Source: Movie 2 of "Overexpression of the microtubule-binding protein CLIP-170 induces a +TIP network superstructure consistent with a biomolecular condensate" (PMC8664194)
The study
CLIP-170 is a plus-end tracking protein (+TIP), one of a group of mutually interacting proteins that follow growing microtubule ends, where they appear as "comets". Earlier work reported that strong overexpression of CLIP-170 produces large structures called "patches". The authors overexpress CLIP-170 in cultured cells and use live imaging, immunostaining and photobleaching to ask what the patches are.

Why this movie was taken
It belongs to a set of live recordings of cells at different expression levels. It shows one NIH3T3 (mouse) cell with a medium-low level of GFP-CLIP-170, 24–27 h after transient transfection, kept at 37°C. Single panel, widefield fluorescence, greyscale; brightness reports GFP-CLIP-170. Microtubules are not labelled separately. No drug treatment is mentioned. The printed clock runs from 0 to 120 s over 41 frames, so about 3 s per frame. Scale bar 10 µm. Yellow arrows were added by the authors to point out structures of interest.

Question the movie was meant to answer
Where is GFP-CLIP-170 found at this expression level, and how do the labelled structures look and behave over time?

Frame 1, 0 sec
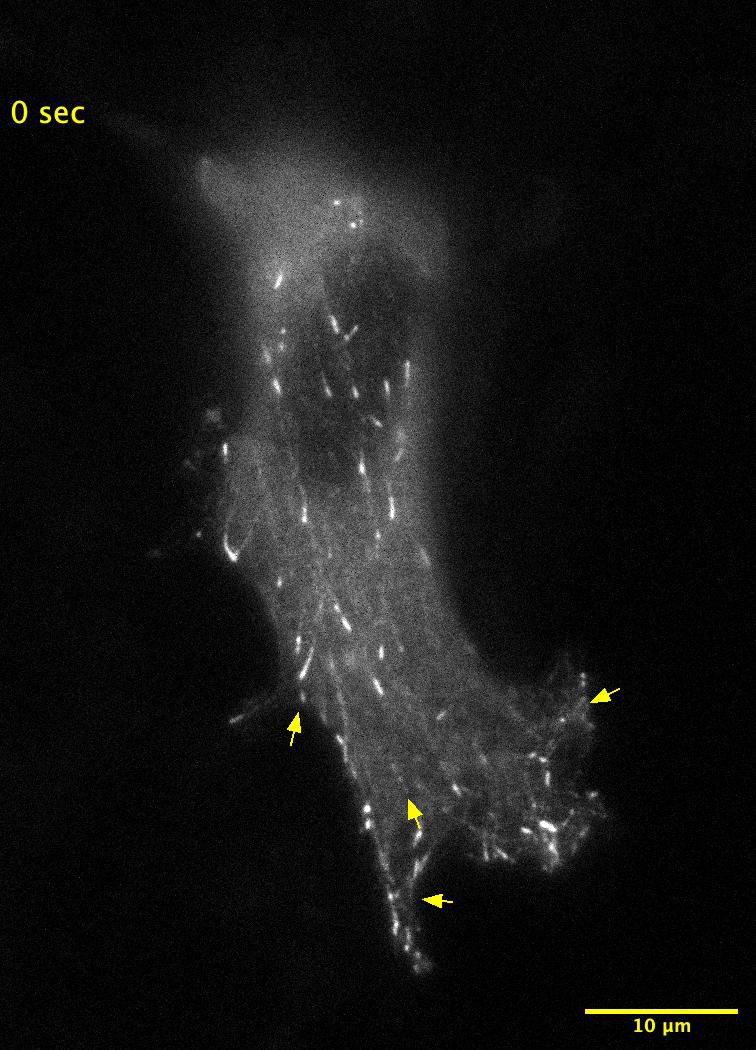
This NIH3T3 fibroblast is running a dynamic microtubule array, and its GFP-CLIP-170 is concentrated mainly in what look like plus-end comets. From other work, CLIP-170 binds growing ends through its CAP-Gly domains, recognising EB1 and the tyrosinated tail of tubulin. Individual molecules stay only briefly, so a comet lasts while growth keeps creating fresh binding sites and fades when growth stops. Extra CLIP-170 could saturate those sites, spill along the lattice or assemble with its +TIP partners into patches; the movie probes where this expression level falls.

Here the protein occupies three pools. Bright dashes, mostly one to two micrometres long, lie along the cell's long axis and cluster in the two protrusions. Fainter lines trail behind some of them, suggesting that CLIP-170 also decorates older lattice. A diffuse cytosolic pool fills the cell body but is weaker over the nucleus, and looks strongest beyond it, probably because the cell is thicker there. One labelled microtubule bends sharply at the cell margin, as if its end had met the cortex.

No large patches are evident. The small round dots beyond the nucleus could be small assemblies or comets seen end-on; only their motion can help decide, and one frame cannot show which ends are growing.

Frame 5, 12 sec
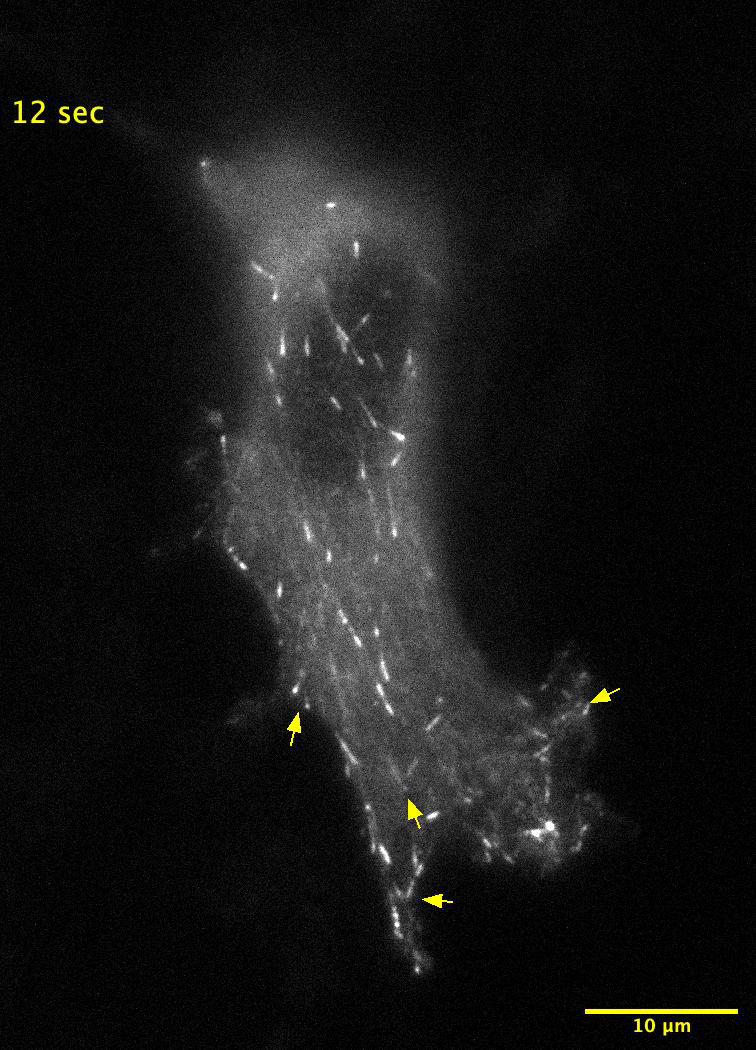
Most of the bright dashes now behave as true plus-end comets: microtubules are polymerising outward, and GFP-CLIP-170 keeps moving to the new end while the older lattice behind it loses signal. In the cell body, several dashes advance 1.2–1.5 µm in 12 s along the long axis toward the protrusions, or roughly 0.10–0.12 µm/s. That is slower than the 0.33 µm/s mean reported for EB3 comets in HT-1080 cells (PMC8606533), but this expression level clearly still permits growth and tip tracking.

At the margin, the bent microtubule has sent its tip about 1 µm along the cell edge and the hook has relaxed, suggesting that the cortex deflected growth without stopping it. Near the leftmost arrow, by contrast, a comet shortens and dims as it nears the edge, probably because growth is slowing and its binding sites are aging.

Beyond the nucleus, the dots have given way to short dashes, one apparently displaced, favouring comets over stable assemblies. The bright cluster in the broad protrusion persists almost in place; it could be crowded, stalled ends or a small CLIP-170 assembly.

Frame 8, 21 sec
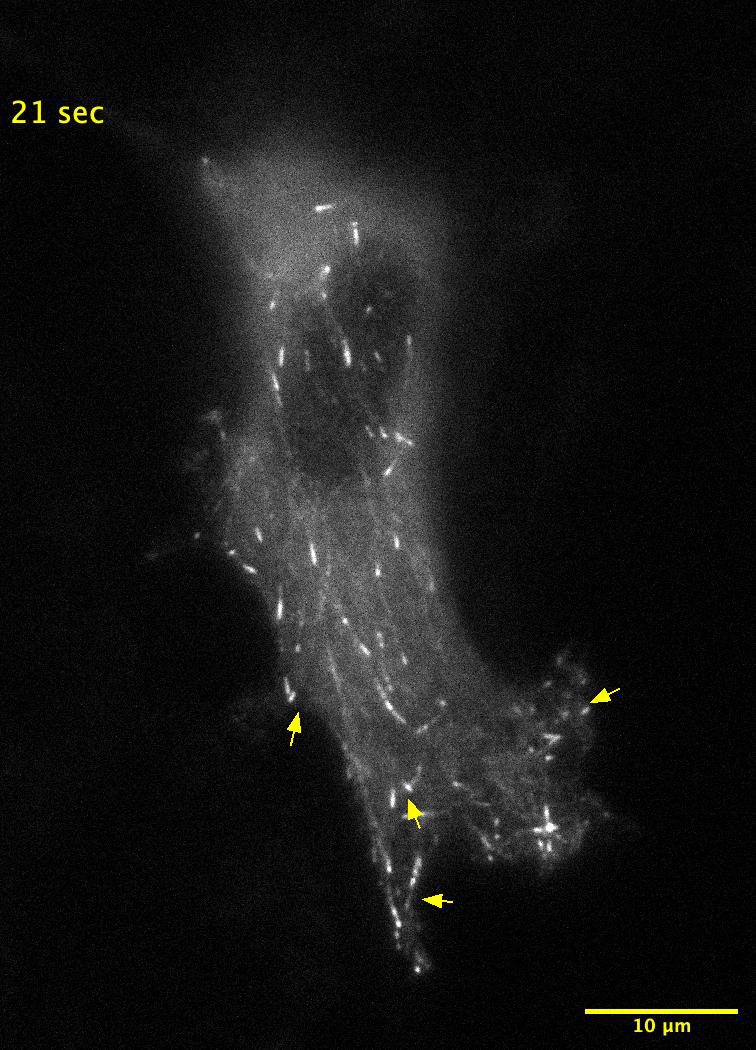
Microtubule growth continues in the cell body but stalls or turns where ends reach the periphery, and GFP-CLIP-170 reports both. A comet along the margin advances about 1.2 µm in 9 s (roughly 0.14 µm/s), while one beyond the nucleus moves toward the opposite pole, as expected if the array radiates from near the nucleus.

At the leftmost arrow, the edge spot barely moves but has not died away, so my earlier suggestion of aging sites was premature; a second comet now grows in beside it. Perhaps the cortex holds this end while slow growth renews its sites. Near the middle arrow, microtubules grow transversely, and one comet brightens at its tip, though a focus change could contribute.

In the broad protrusion, the bright core stays put while short dashes around it rearrange into a cross. Converging microtubule ends explain the changing arms, but the persistent core could still be a small assembly.

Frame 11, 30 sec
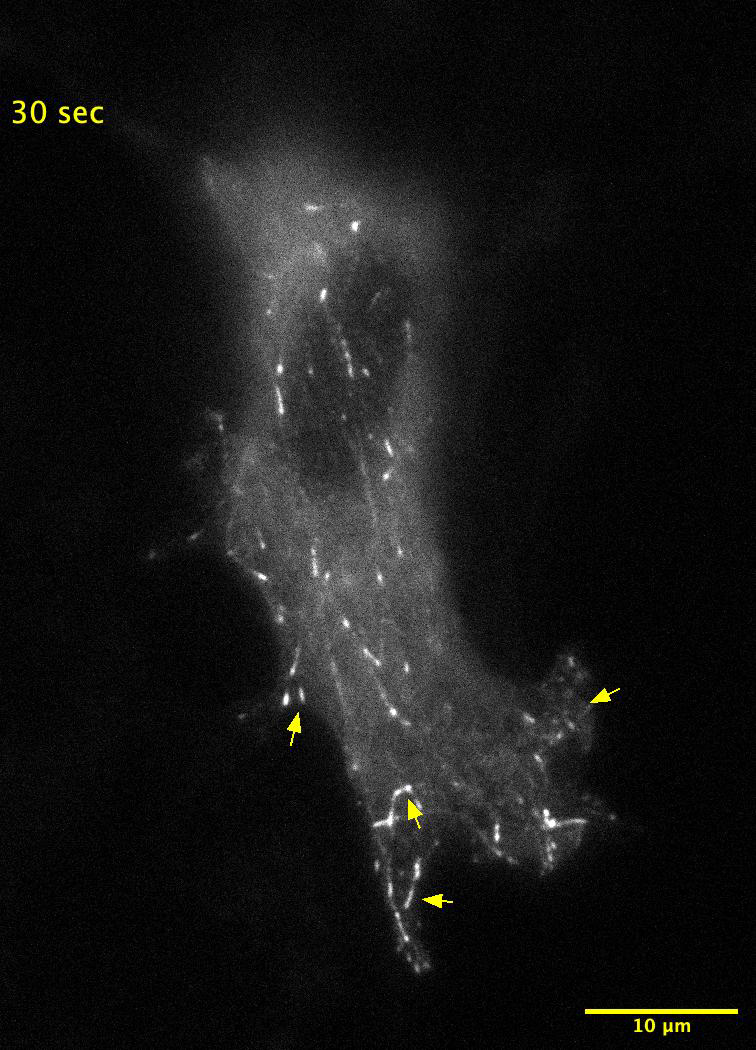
Microtubule ends growing at about 0.2 µm/s are now crossing and meeting in both protrusions, so much of the clustered GFP-CLIP-170 signal looks like overlapping microtubules. Near the middle arrow, a transverse comet advances about 2 µm toward the margin, while a neighbouring tip and a short dash appeared joined within 3 s as a sharp arch that persists. That is rather fast for growth alone, so a buckled microtubule, an already labelled stretch coming into focus or two ends meeting seem likelier. The arch stays bright along roughly 3 µm, suggesting that CLIP-170 lingers on bent lattice as well as at tips.

In the broad protrusion, the cross loses its inner arm and its outer arm lengthens toward the edge as the core resolves into two spots. This weakens my case for a stable assembly, though the core has not vanished.

At the leftmost arrow, a second labelled end now sits beside the persistent edge spot while another comet approaches. Perhaps a shared track or cortical site guides them there.

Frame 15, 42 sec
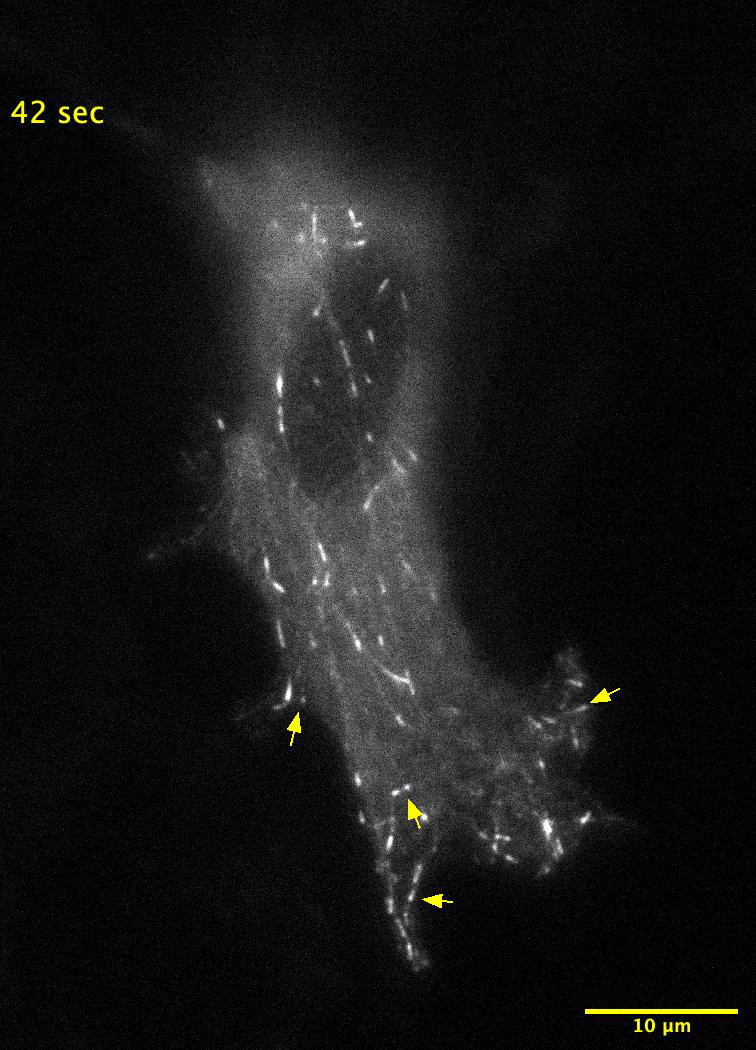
GFP-CLIP-170 is being stripped from older lattice within seconds while growing tips keep collecting it. Near the middle arrow, the arch loses most of its signal by 36 s and leaves a stationary spot at its bend, so I was wrong that the arch persists or that CLIP-170 lingers there. Release from aging sites would explain this, though depolymerisation or a focus change could also contribute. Meanwhile a comet below the arch advances about 1.5 µm into the narrow protrusion.

In the cell body, a comet growing at nearly 0.2 µm/s curves into the path of a slower one, and the two now join in a V. That shows how separate microtubules can briefly mimic one bent structure.

At the leftmost arrow, the held end appears to escape: from 36 s a faint labelled stretch turns out of the edge spot and points into the thin process beyond. The approaching comet reaches the same corner and fuses with the spot by 39 s as the neighbouring end fades, favouring a shared track. In the broad protrusion, the core stretches toward the edge, making crowded growing ends likelier than a stable assembly.

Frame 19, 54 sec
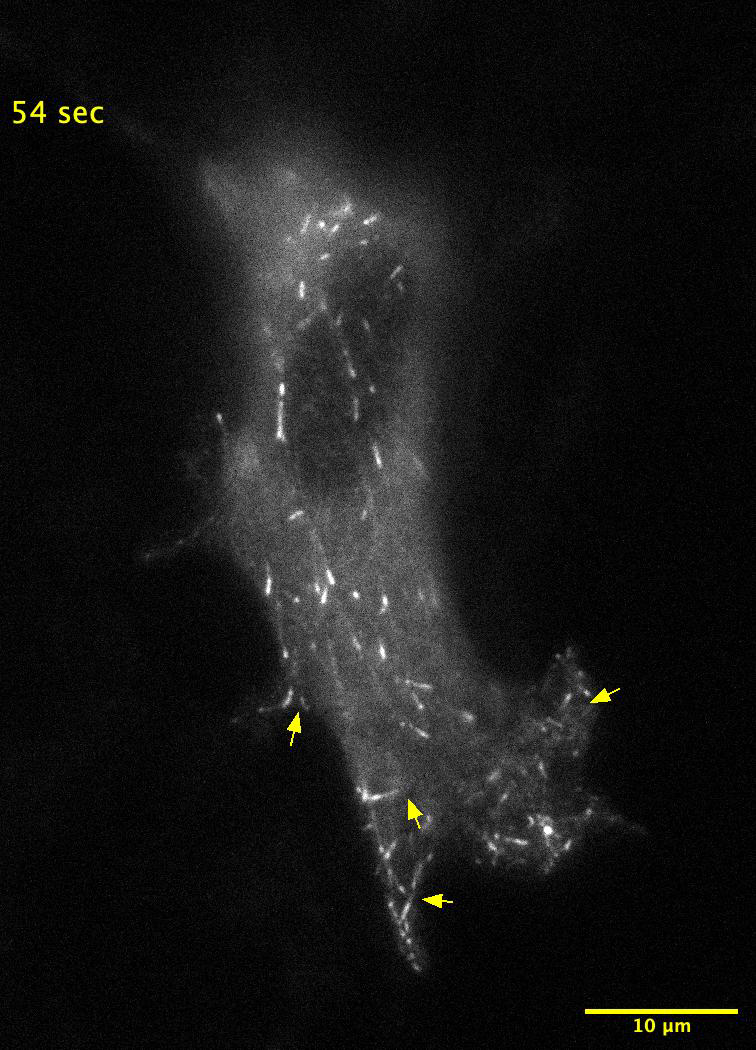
Microtubules are growing past one another and into the cell edge, and GFP-CLIP-170 moves on with each tip. Near the middle arrow, a transverse comet leaves the old bend and advances nearly 2 µm (about 0.15 µm/s) until it meets signal at the opposite margin, with a roughly 2 µm labelled stretch behind it. The spot at the bend disappears within about 6 s, so it was no lasting assembly.

In the cell body, the V opens as its arms advance in diverging directions, confirming that two separate ends had only met.

At the leftmost arrow, the edge redirects growth as well as holding it. A tip that turned at the corner moves out along the thin process at about 0.1 µm/s, gaining about 1.2 µm. The follower stays at the corner and dims from about 51 s, and the neighbouring end brightens briefly, then dims. Slowed growth or catastrophe with loss of binding sites could explain the dimming, as could a focus change.

In the broad protrusion, the core shrinks back to a compact, nearly stationary spot while dashes around it reorganise. I therefore leaned too far toward crowded growing ends; a small CLIP-170 assembly or a held end remains possible.

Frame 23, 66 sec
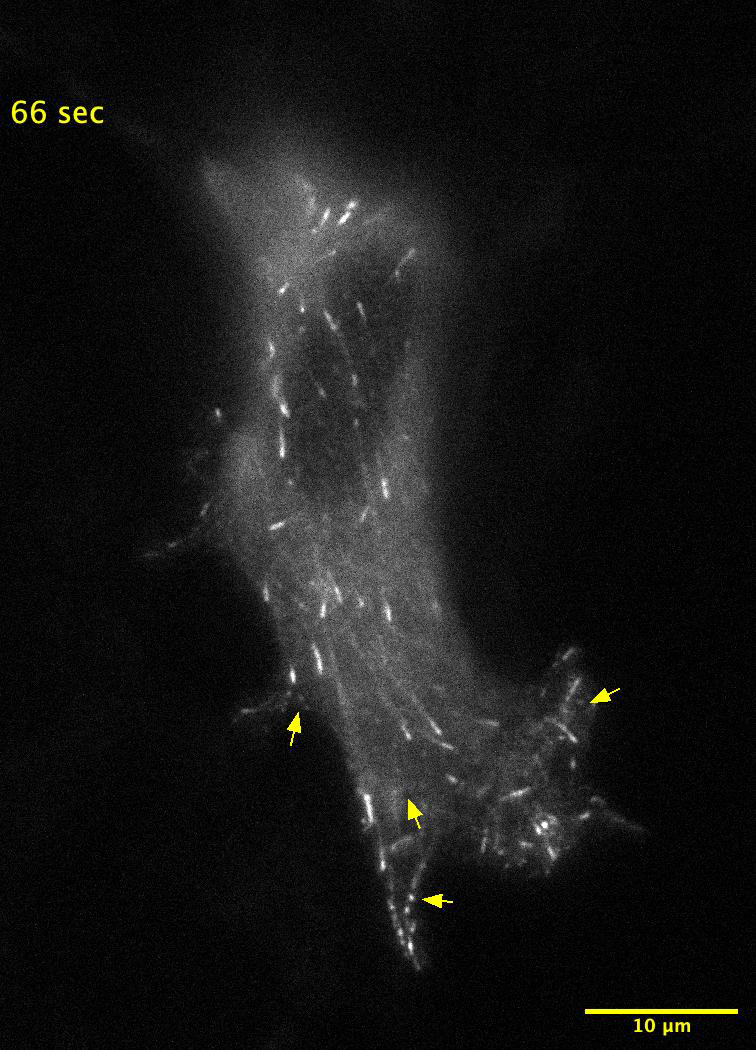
Microtubules that reach the edge of the narrow protrusion are redirected along it. Near the middle arrow, the transverse labelled stretch fades within about 6 s while a comet brightens at the same margin spot and grows toward the tip at roughly 0.13 µm/s. The transverse microtubule may have turned almost 90°, but a second end growing along that margin fits too.

At the leftmost arrow, the tip in the thin process gains another 0.8 µm by 63 s and then starts to dim, while the signal left at the corner nearly disappears. Another comet follows the same path toward the corner at about 0.12 µm/s, supporting a shared track and loss of binding sites at the older end.

In the cell body, comets curve toward the broad protrusion with faint trails several micrometres long. My claim that CLIP-170 is stripped from old lattice was too absolute: most leaves, but a little probably stays.

In the broad protrusion, the core weakens into several spots without moving away, so a single solid assembly looks less likely, though a small cluster remains possible.

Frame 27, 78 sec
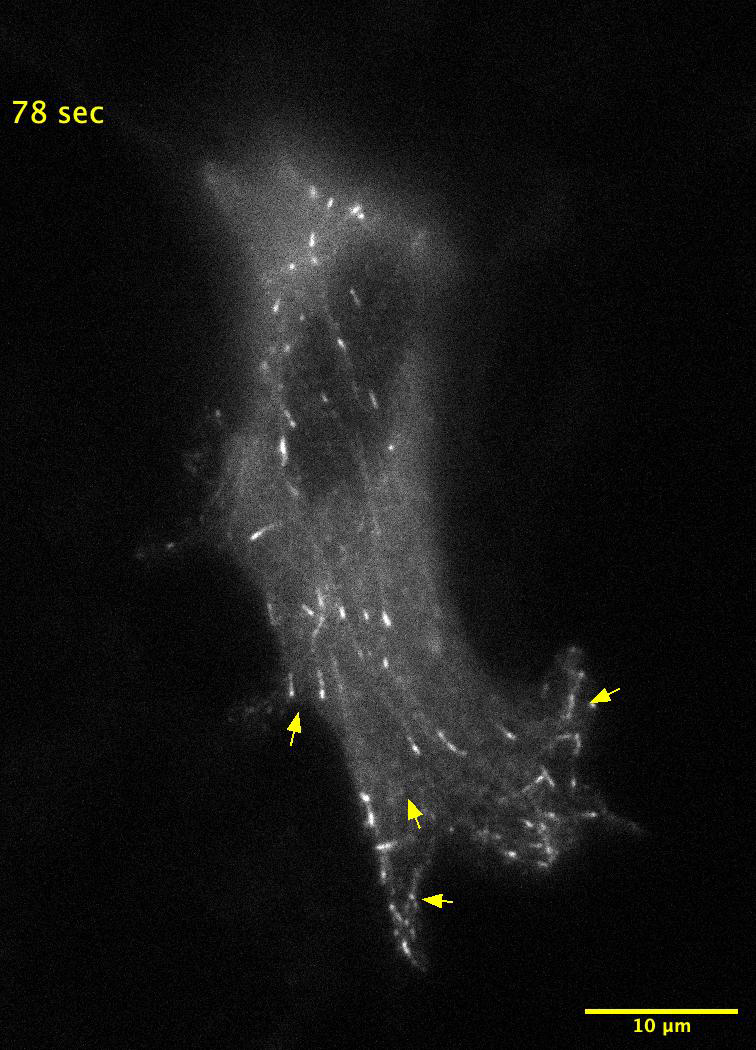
Microtubule tips slow as they approach the cell edge, and their GFP-CLIP-170 comets weaken with them. At the leftmost arrow, the following comet now creeps at about 0.07 µm/s or less; its inner neighbour covers about 1 µm in 6 s, then only about 0.6 µm in the next 6 s, and both dim. Cortical resistance or fewer fresh binding sites could explain this.

In the narrow protrusion, another transverse comet brightens at 72 s while still inside the margin, crosses a labelled microtubule running along it, and gains about 0.6 µm by 78 s, most of it in the first 3 s. It too slows near the edge, and has not yet turned.

In the cell body, comets curving into the broad protrusion advance at about 0.1 µm/s, and one follows the bend of the end ahead so closely that they look like a single curved segment, suggesting a shared track.

In the broad protrusion, the weakening core loses its compact spot between 69 and 72 s, leaving scattered dashes, while two nearby ends meet in a V. Unless it left focus, this is strong evidence against a lasting patch there.

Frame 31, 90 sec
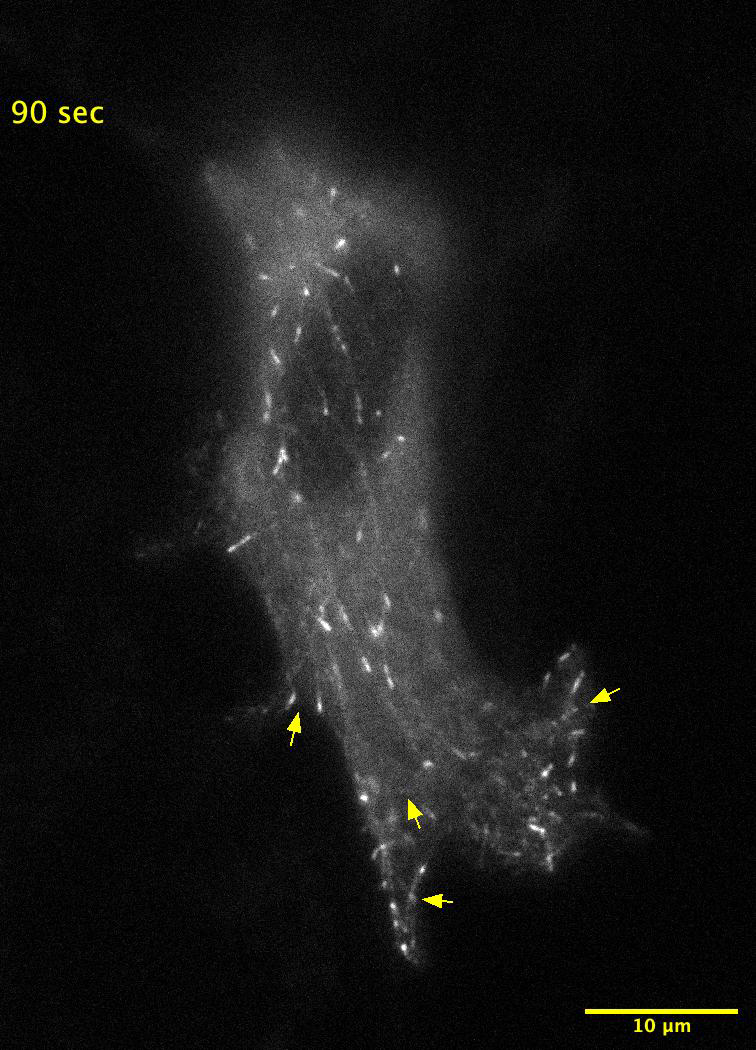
Microtubule growth near the edge comes in pauses and restarts. At the leftmost arrow, the edge comet stalls after about 81 s, shortens and tilts toward the thin process, while its inner neighbour, almost still at first, then advances about 0.8 µm in 9 s. My reading of steady slowing toward the edge was therefore too simple; this end paused without undergoing lasting catastrophe. At the flank above them, another tip grows toward the edge at about 0.12 µm/s, still brightly labelled.

In the cell body, two comets converge into a V by 87 s and form one bright spot by 90 s, as a third comes up beside them. The V in the broad protrusion has come apart. Both fit overlap of separate ends, though only the second is seen to separate. The comets curving into that protrusion lose most of their GFP-CLIP-170 but leave faint lines, consistent with slower growth and weak lattice binding, or with a change in focus.

In the narrow protrusion, the transverse end reaches the edge and kinks along it by 90 s, so it was turned after a short delay. Above it on the margin, one compact spot stays put as the stretch beside it fades. A held end or small CLIP-170 assembly could explain it.

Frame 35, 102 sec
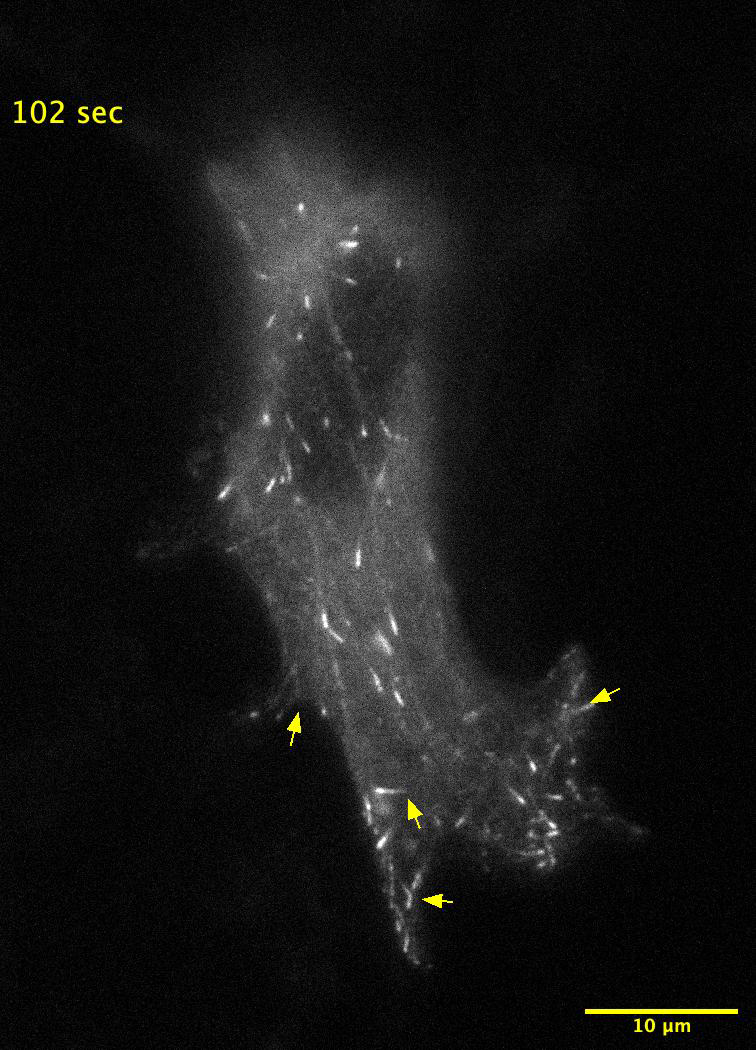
Microtubule ends here keep switching between pausing and growing, and GFP-CLIP-170 reports each change within seconds. Beside the middle arrow, a comet appears by 93 s and grows toward the margin at about 0.16 µm/s, leaving a dimmer trail about 2 µm long. The frames cannot separate rescue or new nucleation from an end rising into focus.

The compact margin spot that I thought might be a small assembly stretches and advances along the edge after 93 s, so a held end that resumed growth now fits better.

On the flank, the bright comet kinks as it meets the edge and loses its signal by 96 s, yet a faint line stays. That microtubule probably paused with weak lattice labelling rather than shrinking away. At the leftmost arrow, the inner end stalls after 96 s and shrinks to a dot. The tilted edge comet thins toward the thin process and faint spots appear there, probably ends entering it as one did before.

In the cell body, the two ends of the V do not separate: their merged spot stays bright, elongates and moves on toward the protrusions, while the third comet follows beside it. Two microtubules growing close together would explain this; a brief cluster of CLIP-170 carried at the ends cannot be excluded.

